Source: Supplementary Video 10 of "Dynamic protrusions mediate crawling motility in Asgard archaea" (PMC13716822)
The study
The authors set up oxygen-free live-cell microscopy of cultivated Asgard archaea, which have a central cell body with thin protrusions and an actin homologue, Lokiactin. They film cells on glass and test drugs known to act on eukaryotic actin.

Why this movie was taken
It belongs to a dose series of Swinholide A, a toxin that sequesters actin dimers and severs actin filaments in eukaryotes. Candidatus Lokiarchaeum ossiferum, from an enrichment culture that also contains bacterial partners, was loaded with the drug into sealed flow chambers; inhibitor effects were assessed after about 90 min. Four columns, left to right: 0.5, 5, 50 and 500 ng/mL; each column stacks four example fields. No untreated or solvent-only panel is shown. Greyscale, no fluorescent marker; apparently phase contrast (the caption does not name the method). 2 s per frame, printed clock 00:00 to 04:58 min. Scale bars 5 µm.

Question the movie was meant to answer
Do the shape, protrusions or movement of the cells differ between Swinholide A concentrations, and if so how and from which dose?

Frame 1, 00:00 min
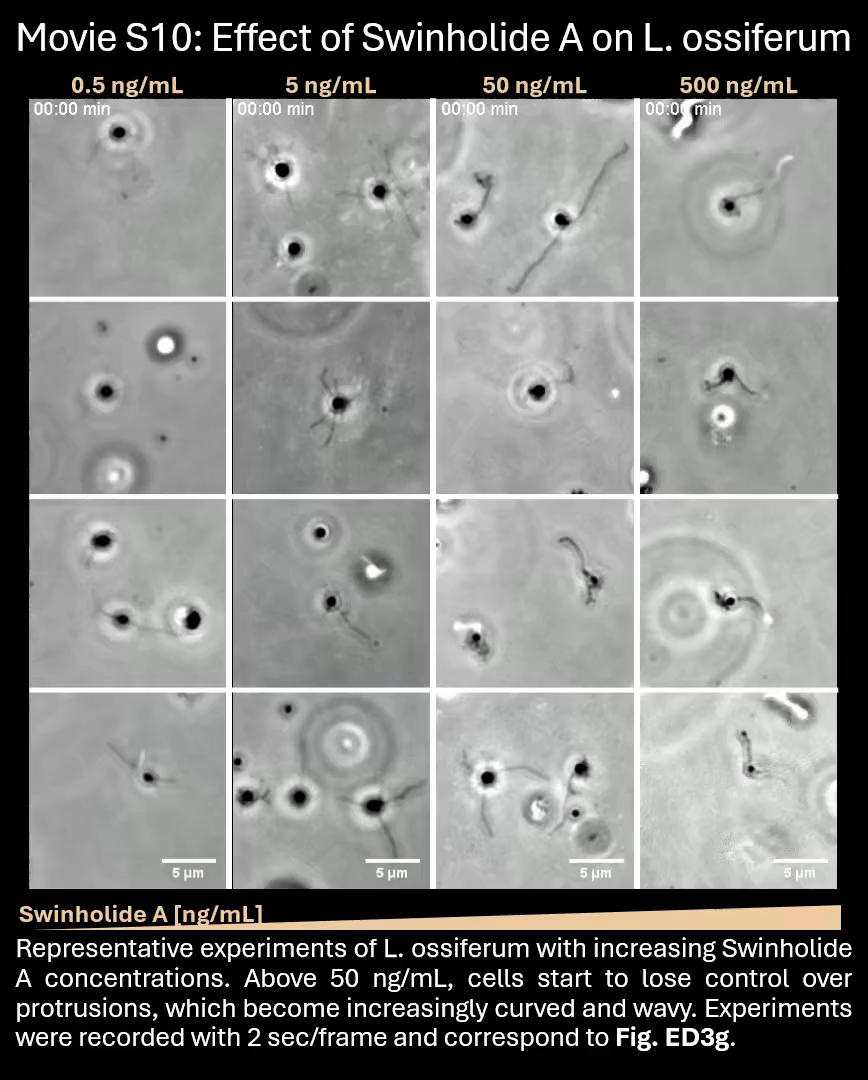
Each *L. ossiferum* cell is a compact body about 1 µm across that extends thin protrusions, some several times longer than the body. Cryo-electron tomography of this species found actin-like filaments, identified as Lokiactin, running through bodies and protrusions and probably scaffolding them (PMC9834061). Swinholide A tests that idea: in eukaryotes it sequesters actin dimers and severs filaments, so if it acts on Lokiactin, protrusions should lose support or controlled placement.

The cells have probably already been in drug for about 90 minutes, so this frame shows an established state rather than the onset. At 0.5 and 5 ng/mL, the cells mostly hold fine, fairly straight protrusions, radiating in several directions in some 5 ng/mL cells; a few bodies show none in focus. At 50 ng/mL the cells are mixed: one keeps two long, nearly straight arms and another two shorter, only slightly bent ones, while others carry hooked or crumpled arms. At 500 ng/mL, the cells have few protrusions, mostly bent or kinked, and some curve out of focus, so they probably are not held flat against the glass.

Shape therefore already seems to differ by dose, most clearly at 500 ng/mL and in part at 50, but with few selected cells and no untreated panel. Whether the bent protrusions are limp or fixed in shape needs the coming frames. Some of the other objects and ringed out-of-focus bodies may be microbial partners.

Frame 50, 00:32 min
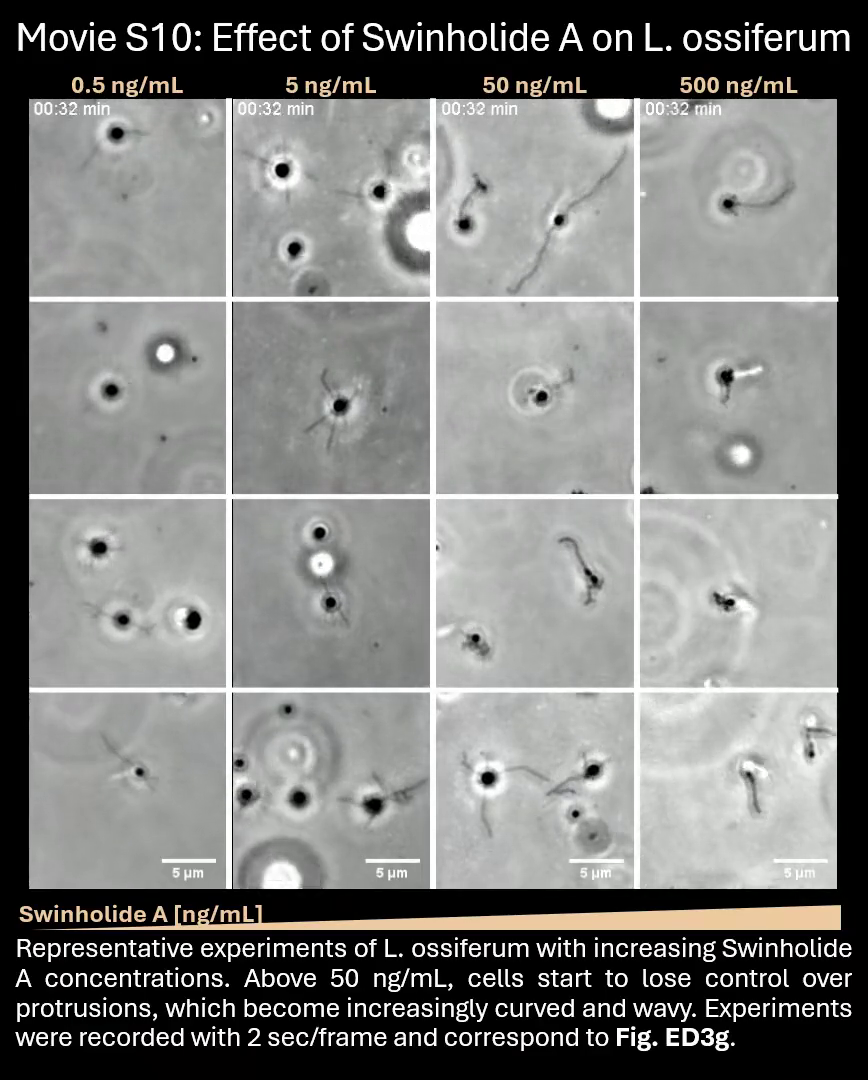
At 500 ng/mL, the cells have protrusions that swing freely, whereas two cells at 5 ng/mL withdraw theirs. In the third 5 ng/mL field, a nearly straight arm about 5 µm long drops to about 2.5 µm within 4 s of 00:16 and then keeps shortening; in the bottom field, an arm of similar length becomes a stub within about 8 s. Untreated cells filmed in the same study also extend and retract protrusions, so this is probably normal remodelling, although part of such fast loss could be recoil after a tip lets go. The radiating 5 ng/mL cell keeps its layout.

The 500 ng/mL bodies stay near one spot, but their arms change direction within seconds and pass in and out of focus. In the second field an arm points sideways, then away from its neighbour, then sideways again; in the bottom field, arms on opposite sides of the turning body take turns in focus. This irregular, reversible motion is probably thermal or fluid-driven swinging about a local tether, not growth.

At 50 ng/mL, hooked arms and the two long arms barely change, although the long-armed cell's body bobs between them. Those arms are probably stuck to the glass, so their bends say little about stiffness. One bottom-field cell folds and swings its arm, and a clumped third-field cell waves a lifted one. Looser attachment, softer protrusions or both could explain the high-dose motion; weakened Lokiactin support remains only an inference.

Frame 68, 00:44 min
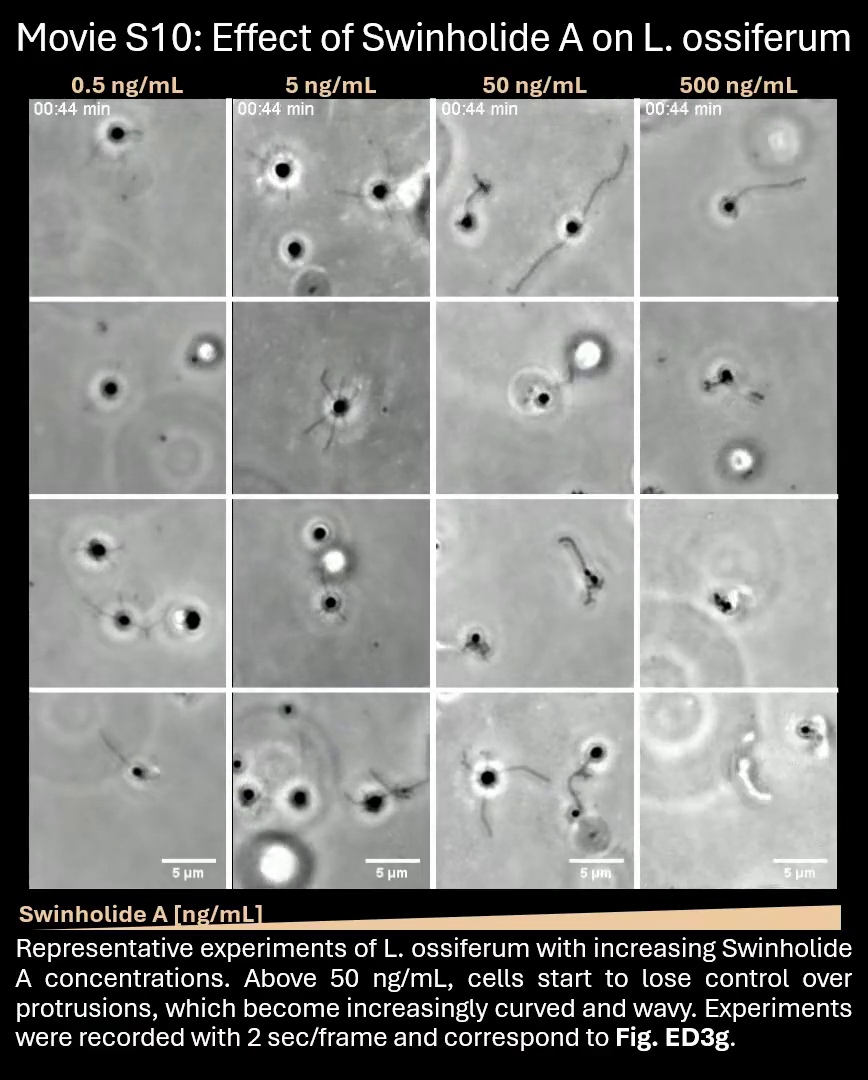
At 500 ng/mL, the cells have arms that change shape as well as direction, which favours flexible protrusions over rigid hooks swinging on a tether. In the top field, an arm that curved in a simple arc shortens from view at 00:36, is back within about 4 s and lies as a long, shallow wave by 00:44, while its body barely moves. Rotation of a stiff, curved arm could mimic part of this. In the second field, one arm swings downward, then the cell shows arms spread to either side. The motion is still irregular, so thermal or fluid forces probably drive it.

At 50 ng/mL, the bottom-field cell shifts by more than 1 µm and its arm flips within about 2 s into a downward wave, which it then roughly keeps. The long-armed cell's body wobbles while its arm tips stay put, as expected if the arms are stuck.

At 5 ng/mL, the cells rebuild rather than flail. The branched cell now holds a new straight arm a few micrometres long, and the third-field cell, still shortening the arm it withdrew, begins another on the opposite side; the radiating cell keeps its layout. Softening from 50 ng/mL fits weakened Lokiactin support, but attachment also differs between cells.

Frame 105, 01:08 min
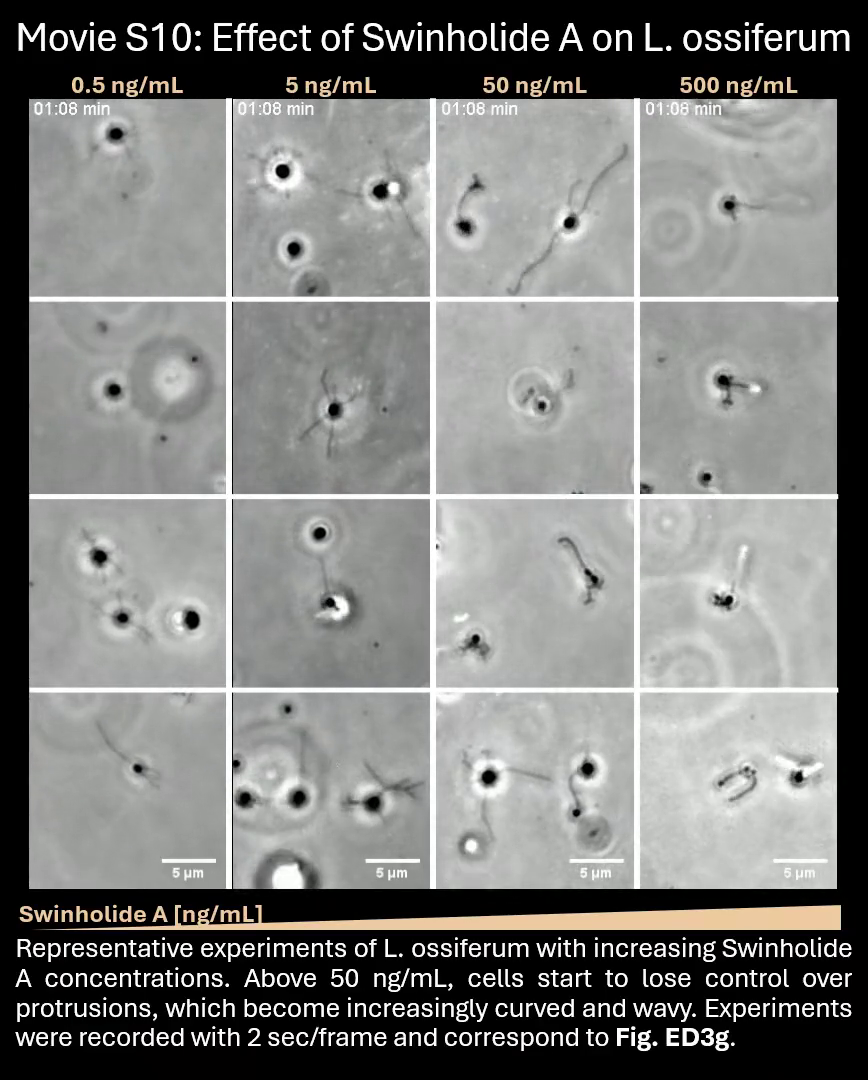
At 500 ng/mL, cells bend protrusions and straighten them again within seconds, while at 5 ng/mL a cell builds a straight one. In the third 500 ng/mL field, an arm hooks, then straightens as it extends out of focus, probably away from the glass. Fluid and thermal forces could bend a weakly supported arm this way. In the bottom field, a blurred curve comes into focus as a narrow U, either one arm doubled back or two trailing the same way, so it does not by itself show softness. The neighbour's body drifts almost 4 µm, so my remark that highest-dose bodies stay near one spot does not hold here.

At 50 ng/mL, the long-armed cell's lower arm becomes wavier while its tip stays put. That arm is therefore anchored near the tip, not stuck throughout, and flexes as the body moves. The third-field hook remains unchanged.

At 5 ng/mL, the third-field cell extends the arm it had begun until it reaches the neighbouring body, several micrometres away, and it stays nearly straight. The radiating cell shifts slightly and rearranges its arms, also mostly straight. Low-dose cells thus move their protrusions by growth as well as by shifting, so movement alone separates the doses less well than bending, as expected if Lokiactin support is weakened.

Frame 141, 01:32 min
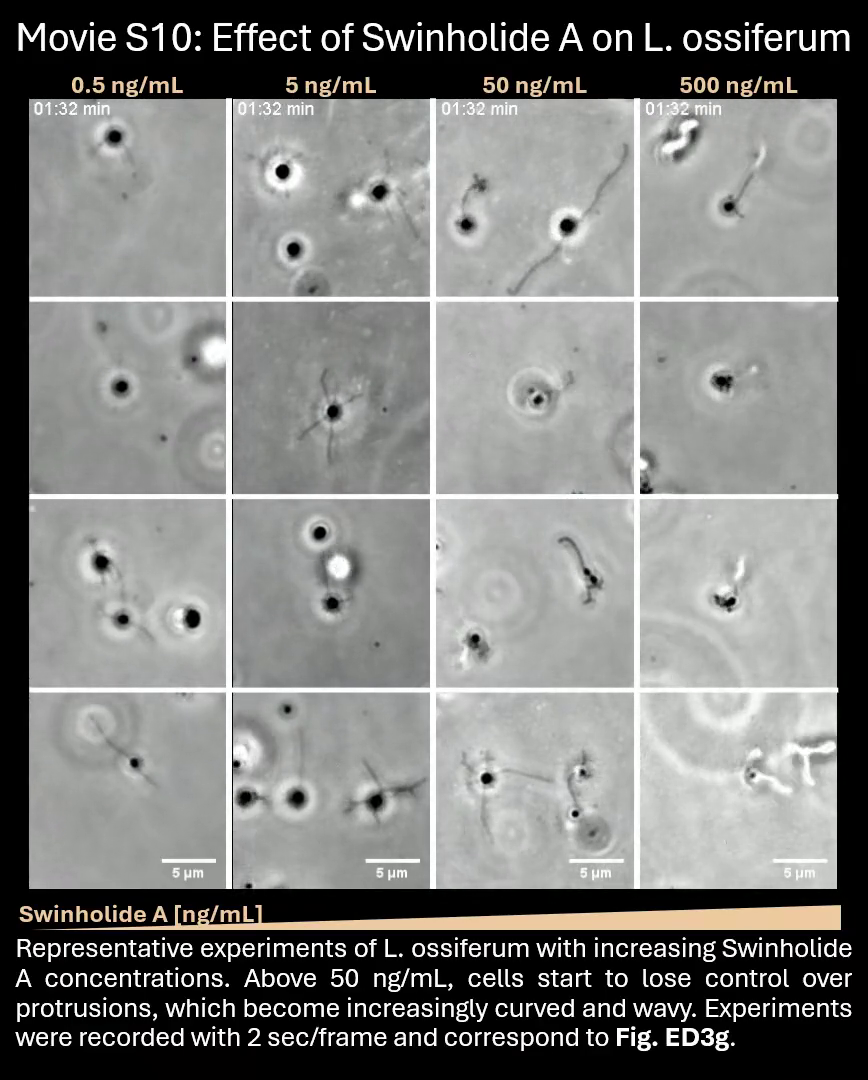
At 500 ng/mL, the cells still fail to hold their protrusions in place or in shape. In the bottom field, the narrow U opens by 01:12 into two arms lying side by side, so it was not one arm doubled back. Both cells then turn and rise partly out of focus, and within seconds their arms look crooked. In the top field an arm hooks, then straightens as it swings upward. Reversible bending like this fits slack protrusions pushed by fluid and thermal forces, probably with weakened Lokiactin support, although tumbling adds apparent shape changes.

At 50 ng/mL, the response is mixed even within one field. The third-field hook stays fixed while its neighbour's arm swings from above the body to below it, so surface attachment probably hides flexibility in some cells.

At 5 ng/mL, the in-focus arms stay mostly straight while the branched cell forks the ends of its side arms. A bright, out-of-focus object circles the third-field cell within about 4 µm, perhaps a tethered partner or the end of a lifted arm. Low-dose cells may therefore also have mobile attachments, and loss of straightness remains the better dose marker.

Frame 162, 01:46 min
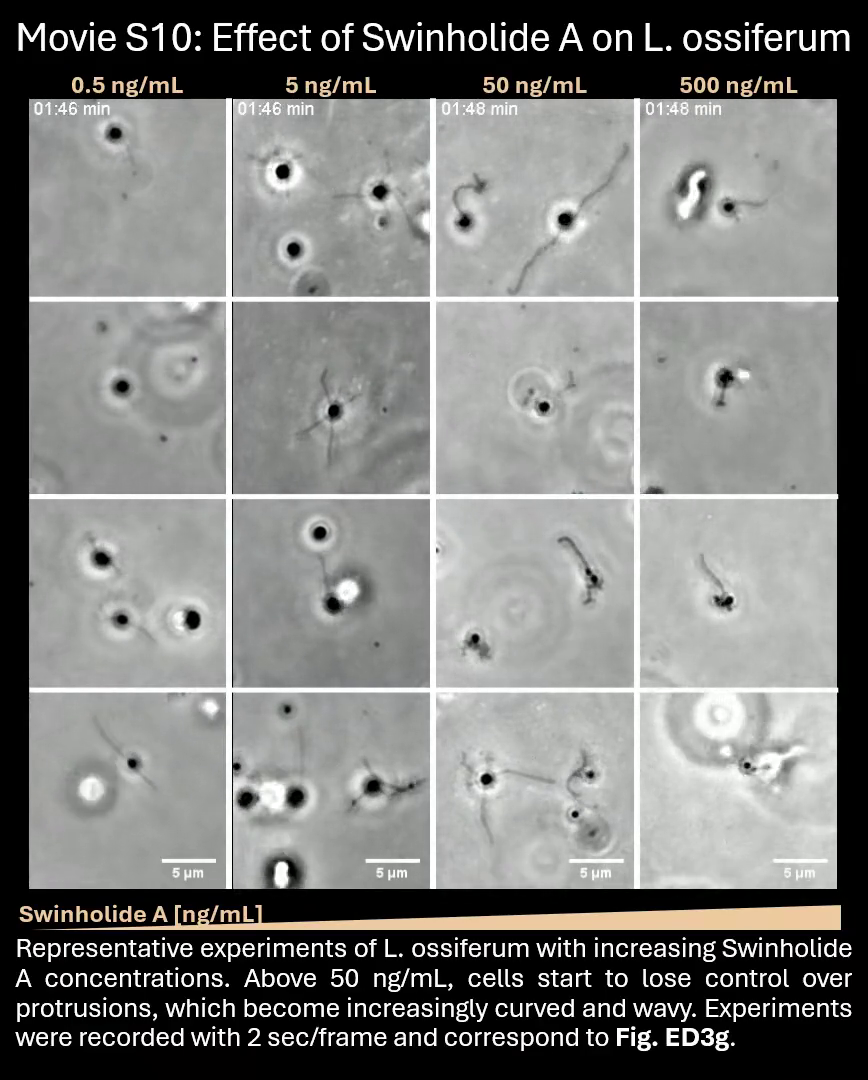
At 50 ng/mL, cells now show bending that tumbling alone does not easily explain. In the top field, the hooked arm bows outward into a rounder arc as the body shifts slightly, while its far end stays put. In the bottom field, the right-hand cell's nearly straight arm curls into an open loop within about 15 s. The long-armed cell's body briefly leaves focus and returns while both arms hold their course. These arms are probably pinned at points along the glass and slack between them, so the top-field arm is not rigidly fixed, as I suggested early on.

At 500 ng/mL, the top-field cell's arm sweeps from upward to sideways and comes into focus with a wave; the third-field arm swings across and settles into a shallow curve. Their bodies scarcely move, so Brownian or fluid forces on flexible arms remain the likely drivers.

Low-dose cells change their arms mainly in length. The branched 5 ng/mL cell shortens its upper straight arm while its forked arm shifts round the body, and the radiating cell's downward arm has crept from about 4.5 to just over 5 µm since 00:56. One 0.5 ng/mL arm bows gently, so low-dose arms are not perfectly rigid. They stay smoother, so the dose effect looks graded, consistent with weakened Lokiactin support.

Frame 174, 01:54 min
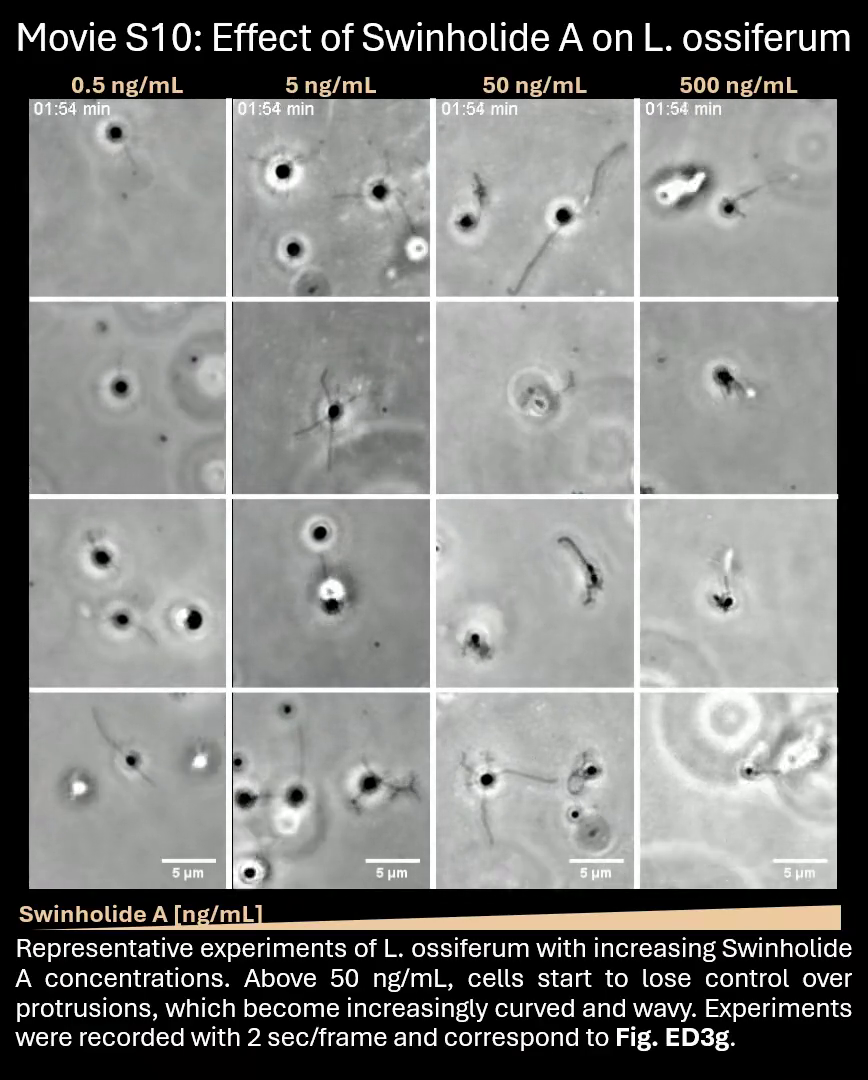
At 50 ng/mL, cells let parts of their protrusions move while other parts stay pinned, supporting slack arms held at points. In the top field, the rounded arc narrows within about 4 s and becomes a wavy line running almost straight to its crumpled end, which stays near the same place. Its neighbour's upper arm becomes wavier and partly leaves focus beside the body. In the bottom field, the open loop first straightens toward its free end, then folds up and by 01:54 forms a closed ring against the body, so it does not keep one shape.

At 500 ng/mL, the top-field cell turns a wavy arm into an upward curve, then a nearly straight one, so it is not locked into a bent shape. The third-field arm swings sideways, leaves focus and returns upright, as expected of passive, reversible motion.

The bottom 0.5 ng/mL cell holds its gently bowed arm while a nearby suspended body drifts about 5 µm, so the arm is either stiffer or better attached. At 5 ng/mL, however, a branched arm splays. In the third field, the circling object and the visible arm move separately, which favours a neighbouring cell or partner over that arm's lifted end.

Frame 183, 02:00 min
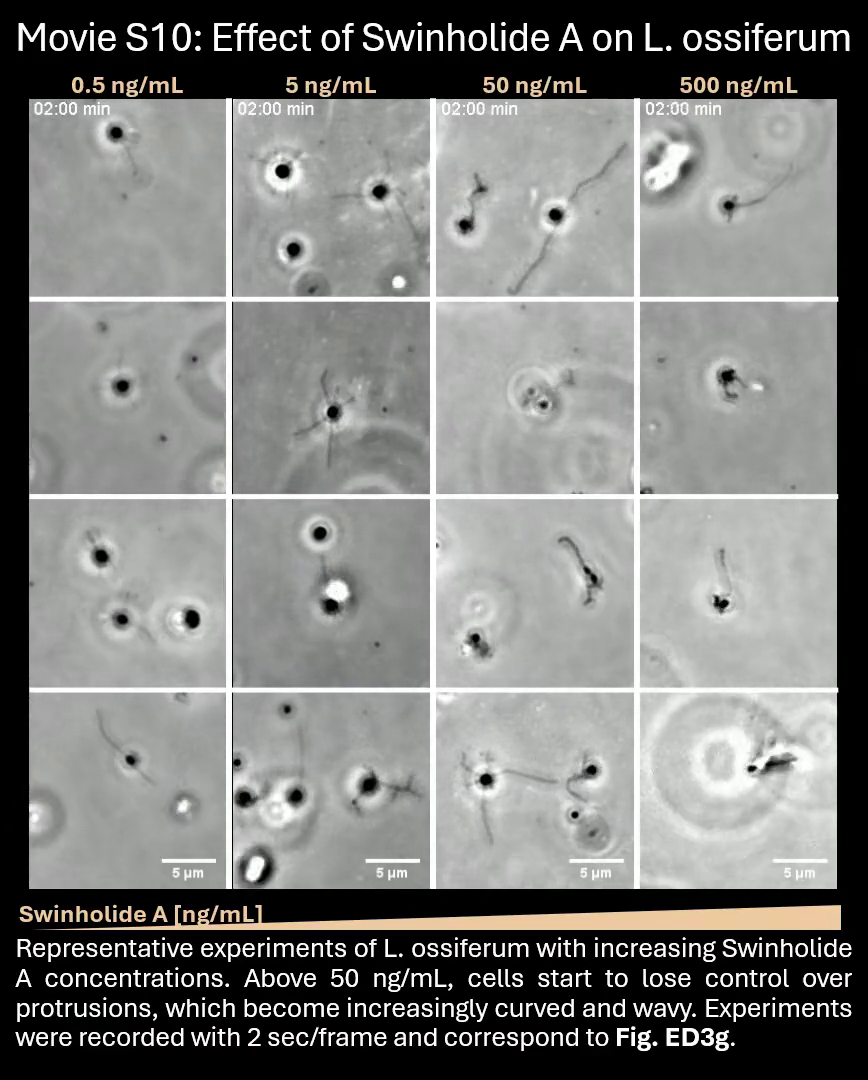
At 50 ng/mL, a cell reverses a tight bend in seconds, so its protrusion is slack rather than set in a curl. In the bottom field, the closed ring opens within about 2 s into an S-shaped arm, then draws into a shallower hook, while the body hardly moves. Passive flexing under thermal or fluid forces probably explains this, although part of the arm may tilt out of focus. The long-armed cell's upper arm returns to focus as a wavy line while its body shifts just under 1 µm and both arm tips stay put, consistent with slack between anchored points. The third-field hook remains fixed.

At 500 ng/mL, the top-field arm bows again, and the third-field arm leans sideways before swinging upright. The bottom-field arm is overlapped by a structured, lifted body, probably its neighbour, so its shape is not evidence here.

The bottom 0.5 ng/mL cell and the radiating 5 ng/mL cell keep their arm layouts, but a branched 5 ng/mL arm narrows its splay. Mobility alone therefore still does not mark the drug effect.

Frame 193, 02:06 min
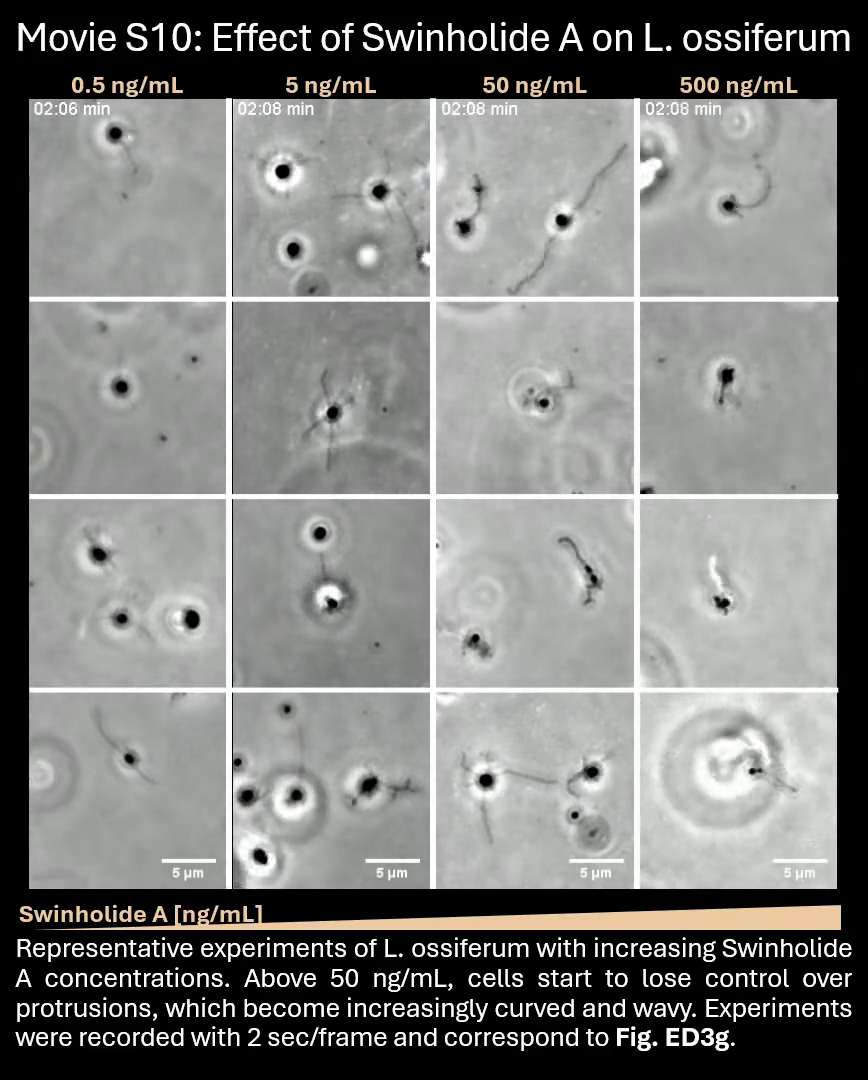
At 500 ng/mL, the cells still cannot hold a protrusion in one shape. In the top field, an arm that ran outward in a shallow bow bends near its far end and then, within about 6 s, curls into a C while its body stays in place. Because the bend spreads along the arm, flexing of a slack protrusion explains this better than rotation of a rigid curved one, although tilt may add to it. In the second field, two arms spread apart, then swing close together below the body. The third-field arm lifts partly out of focus and turns wavy. The bottom-field cell comes clear of the overlapping body with a fairly straight arm, so bending there is intermittent.

At 50 ng/mL, the long-armed cell's body moves about 1 µm while both arm tips stay put, again fitting anchored slack. The bottom-field hook changes shape slightly; the third-field hook does not.

The in-focus low-dose arms largely keep their layouts, consistent with better support, firmer attachment or both.

